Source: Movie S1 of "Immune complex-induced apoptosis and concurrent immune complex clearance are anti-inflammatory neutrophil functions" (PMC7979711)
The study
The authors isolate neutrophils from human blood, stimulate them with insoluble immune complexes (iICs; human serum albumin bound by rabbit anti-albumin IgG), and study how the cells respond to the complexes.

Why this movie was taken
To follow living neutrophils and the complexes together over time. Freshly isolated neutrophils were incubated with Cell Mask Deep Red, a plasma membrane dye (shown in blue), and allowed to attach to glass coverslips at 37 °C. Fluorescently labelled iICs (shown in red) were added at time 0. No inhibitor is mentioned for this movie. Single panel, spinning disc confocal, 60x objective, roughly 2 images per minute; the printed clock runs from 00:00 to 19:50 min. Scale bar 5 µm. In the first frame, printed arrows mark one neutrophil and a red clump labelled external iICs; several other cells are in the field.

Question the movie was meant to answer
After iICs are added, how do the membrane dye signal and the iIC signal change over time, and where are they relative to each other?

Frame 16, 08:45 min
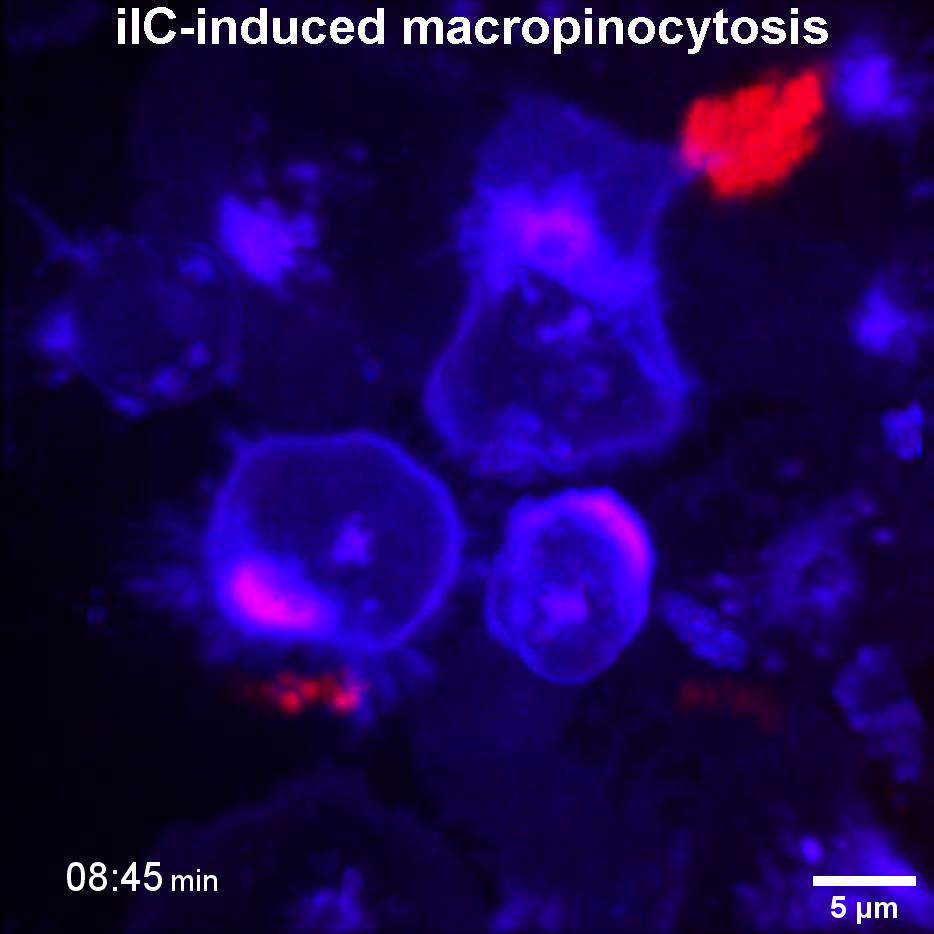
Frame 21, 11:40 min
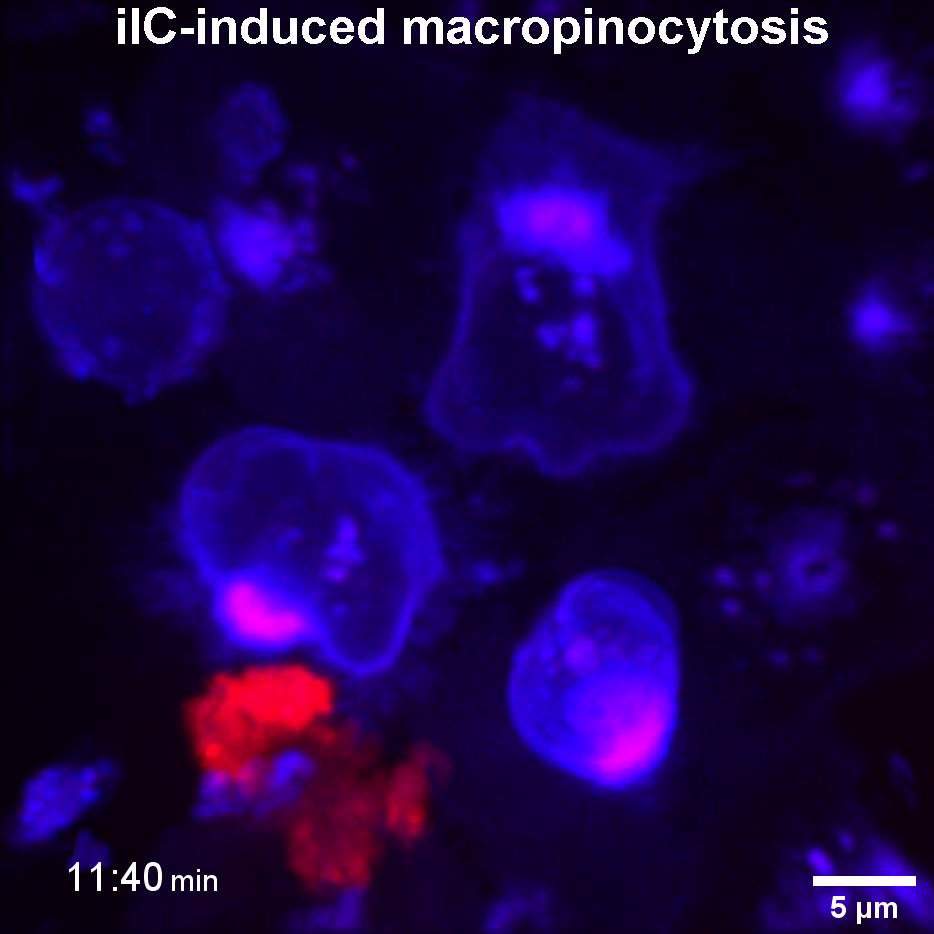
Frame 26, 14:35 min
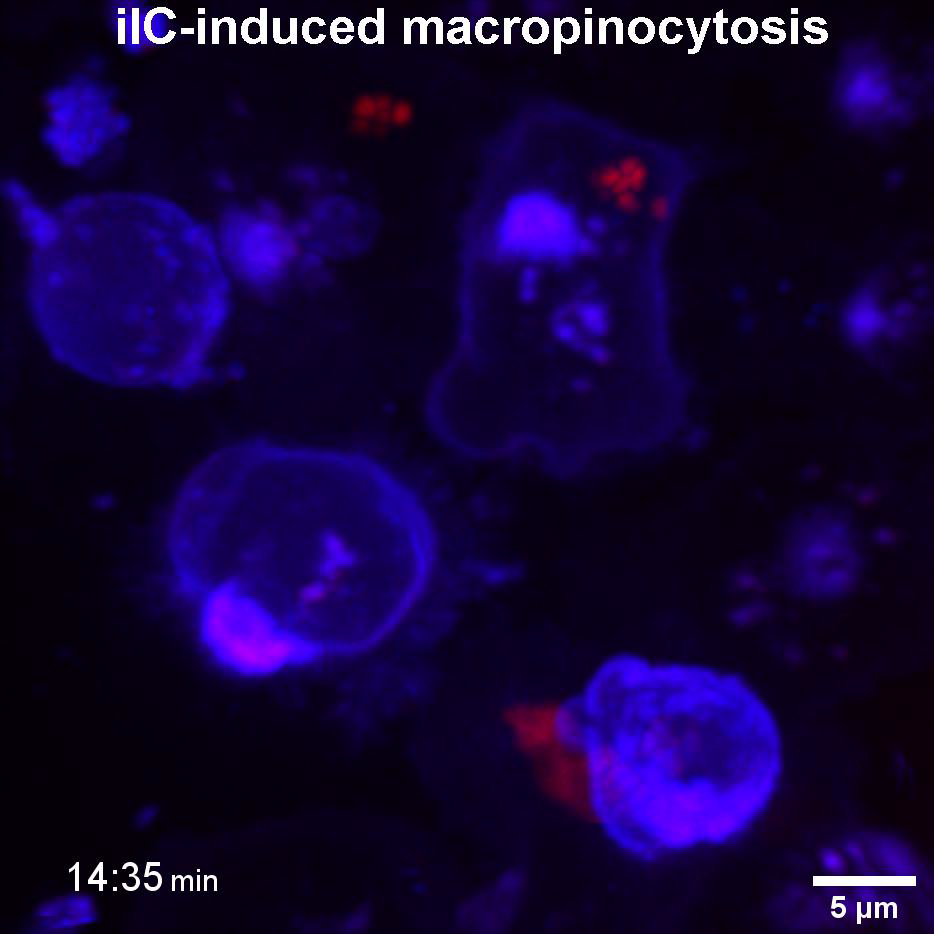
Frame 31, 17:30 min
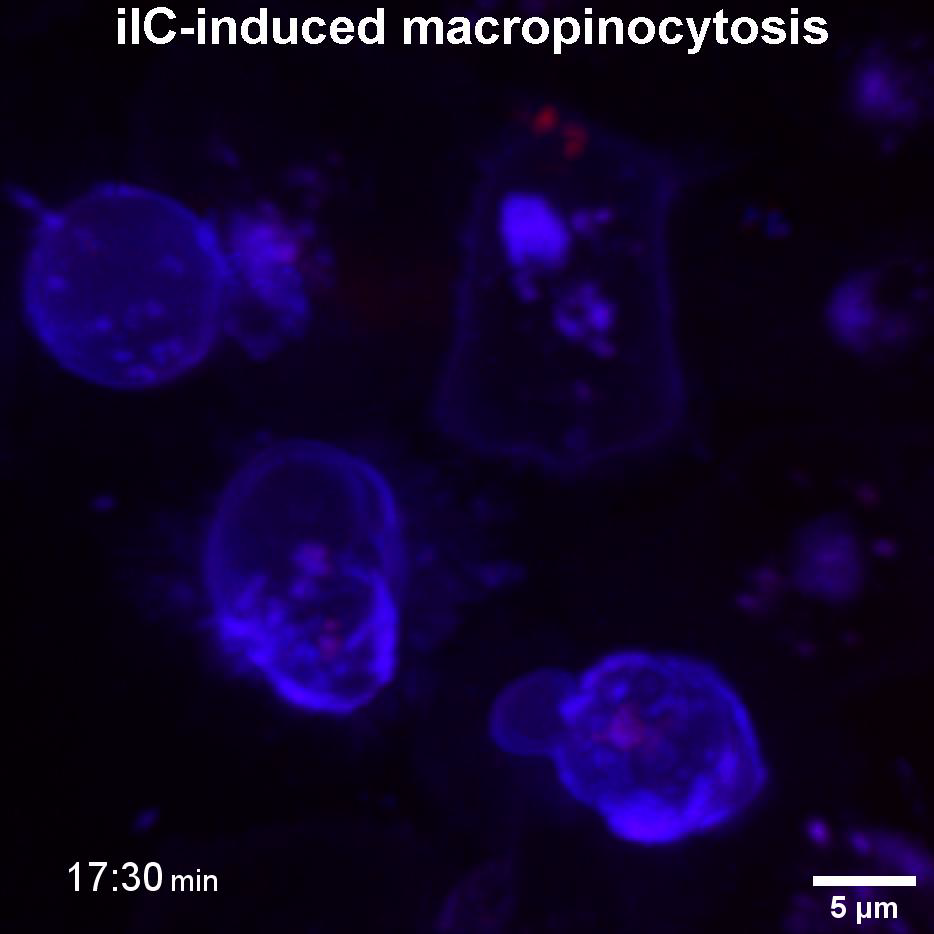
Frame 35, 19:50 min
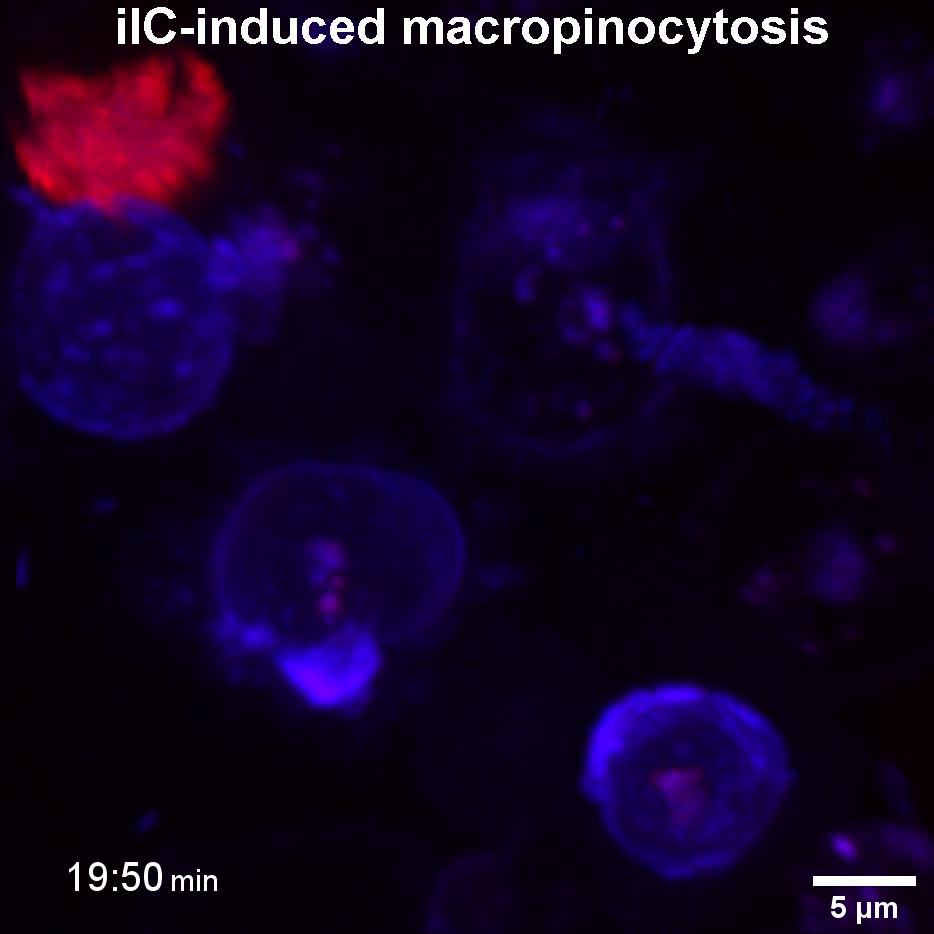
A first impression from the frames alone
IIC foci form a chain from the central patch toward the ruffling pole, and the chain seems to re-aim as the pole shifts. Seen: the central patch is compact until about 10:30. From 11:05 it elongates and iIC-excess spots line up beside it. At 13:25-15:10 the row points obliquely toward the long-lived pole. By 16:55-19:50 the folds and cap lie more directly beneath the patch, and the row also runs straight toward them. A spot overlaps the inner edge of the new ring at 18:40-19:15. Established: endosomes are commonly moved along microtubules toward a pericentrosomal region. Inference: the pole may be an entry site feeding one internal track, with the patch as the collecting compartment. Alternatively the patch and pole are parts of one polarised organelle axis, or the whole cell rotated. The notes describe the spots but not this alignment.

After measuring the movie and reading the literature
Antibody-clump spots string out inside a white cell
In one of three human white blood cells watched, spots carrying swallowed antibody clumps string out between a membrane patch in the middle and the folded edge of the cell, but it is not settled whether the string turns to follow that edge or which way the spots travel.

Tests that would settle this are missing: there is no second movie, z-stack, organelle marker or microtubule drug, and my rotation control was too noisy to use. What follows is one cell of three.

Neutrophils that swallow insoluble immune complexes must move the cargo from the ruffling surface inward. The first reader saw iIC spots lined up between a central membrane patch and the ruffling pole of the marked cell, and thought the line turned with the pole.

The line is real in that cell. The dye colour itself contains red, so I allowed for it. From frame 21 the outer spot is at most 10% clipped and enriched for iIC: red-to-blue 0.34-0.58 against 0.22-0.28 in cytoplasm. Spots form a row in frames 24-35. The patch is older than the uptake; whether it held iIC before frame 20 is hidden by clipping. Neither of the two other loaded cells shows a clear re-aiming row.

The row grows from 1.0 to about 5 um by frame 29 and ends at 2.8 um. The outer spot first appears at the patch's edge and separates from it. This does not fit a pole simply feeding cargo inward, although the late shortening could. At 35 s intervals no spot can be followed with certainty, so direction is unknown.

Re-aiming is mixed. Over 17 frames the angles correlate (r 0.55-0.76), falling to 0.22-0.54 without the linear trend. Early frames show no relation, single steps agree in direction in only 7-9 of 16, and the row misses the pole centre by 20-25 degrees. If the three frames with an unstable pole are left out, the detrended correlation rises to about 0.8, but that choice was made afterwards. The cell also detaches, folds and shrinks then, so whole-cell turning remains possible.

The likeliest reading is a polarised organelle axis from a central endosome or Golgi region to the uptake pole, carrying cargo-bearing endosomes. This is inference.

Fig 7A of the source paper shows the same cell with the row visible from 11'58'' on; the text speaks only of foci merging into a vacuole that loses its signal. Its fixed cells show scattered or arc-like vacuoles, not rows. The nearest published case is an endosome cloud following the centrosome to phagosomes in microglia; tubules running inward from macropinocytic cups are known in macrophages. What is left as new is small: one row in one living neutrophil.

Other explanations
1. Cell detachment, folding, rotation or focus change carries all structures together: about 0.22. For: the cell shrinks and folds in frames 27-35; single plane; row and pole lean shift together late; patch axis also changes sign around frame 31. Against: patch apex moves 1.6 um net (2.4 um at most, frame 31) while the pole reshapes completely. The rotation test failed, so this is not excluded.
2. Inward delivery from entry pole to a collecting patch: about 0.12. For: distal distance falls from 4.6 to 2.9 um in frames 32-33; patch R/B rises 0.30 to 0.43 in frames 24-35. Against: outward lengthening in frames 19-29; cytoplasm R/B also rises (0.22 to 0.28), so unequal fading explains part.
3. Outward extension of vesicles or tubules from patch to pole: about 0.11. For: distal focus appears at the patch's lower edge in frames 19-21 and then separates. Against: identity uncertain after frame 26; late shortening.
4. Bleed-through, clipping or autofluorescence creates the foci: about 0.05. For: the early patch is clipped, and the paper notes raised autofluorescence after iICs (Fig S1 legend). Against: later foci are unsaturated with R/B up to 0.58. Autofluorescence may contribute.

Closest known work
Nearest: PMC9674339 (opened), zebrafish microglia: centrosome moves to the forming phagosome, microtubules make a polarity axis, a Rab5 endosome cloud follows and fuses. Same: central endosomes arranged on an axis to the uptake site. Differs: microglia, apoptotic neurons, markers used. Left as new: at most a row of iIC-carrying spots in one living human neutrophil during immune-complex macropinocytosis.
PMC8203412 (opened): RAW264 macrophages, Rab10 tubules run centripetally from premacropinosomes to the perinuclear Golgi along microtubules. Same: radial link from macropinocytic site to centre. Differs: cell type, direction shown, no immune complexes.
PMC4729869 (opened): review stating the MTOC relocates to the phagosome site, citing Eng et al. 2007 on FcgR phagocytosis in macrophages (PMC1924806, tried, not available).
PMC13406137 (opened): neutrophil macropinocytosis, states live-cell imaging was not done.
PMC7979711: source paper.

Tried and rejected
- Raw red as iIC: rejected, blue pseudocolour contains about 22% red.
- iIC in the early patch: undecidable, clipped.
- Step-by-step re-aiming: not supported (r 0.21-0.42, p 0.11-0.44; sign agreement 7-9 of 16).
- Slow re-aiming: appears strong only after dropping frames 29-31, a post hoc choice; kept as a hint.
- Patch orientation as rotation control: too noisy.
- Pole centroid in frames 29-31: unstable between thresholds.
- Automatic foci detection in the other two cells: contaminated by passing clumps and rims.

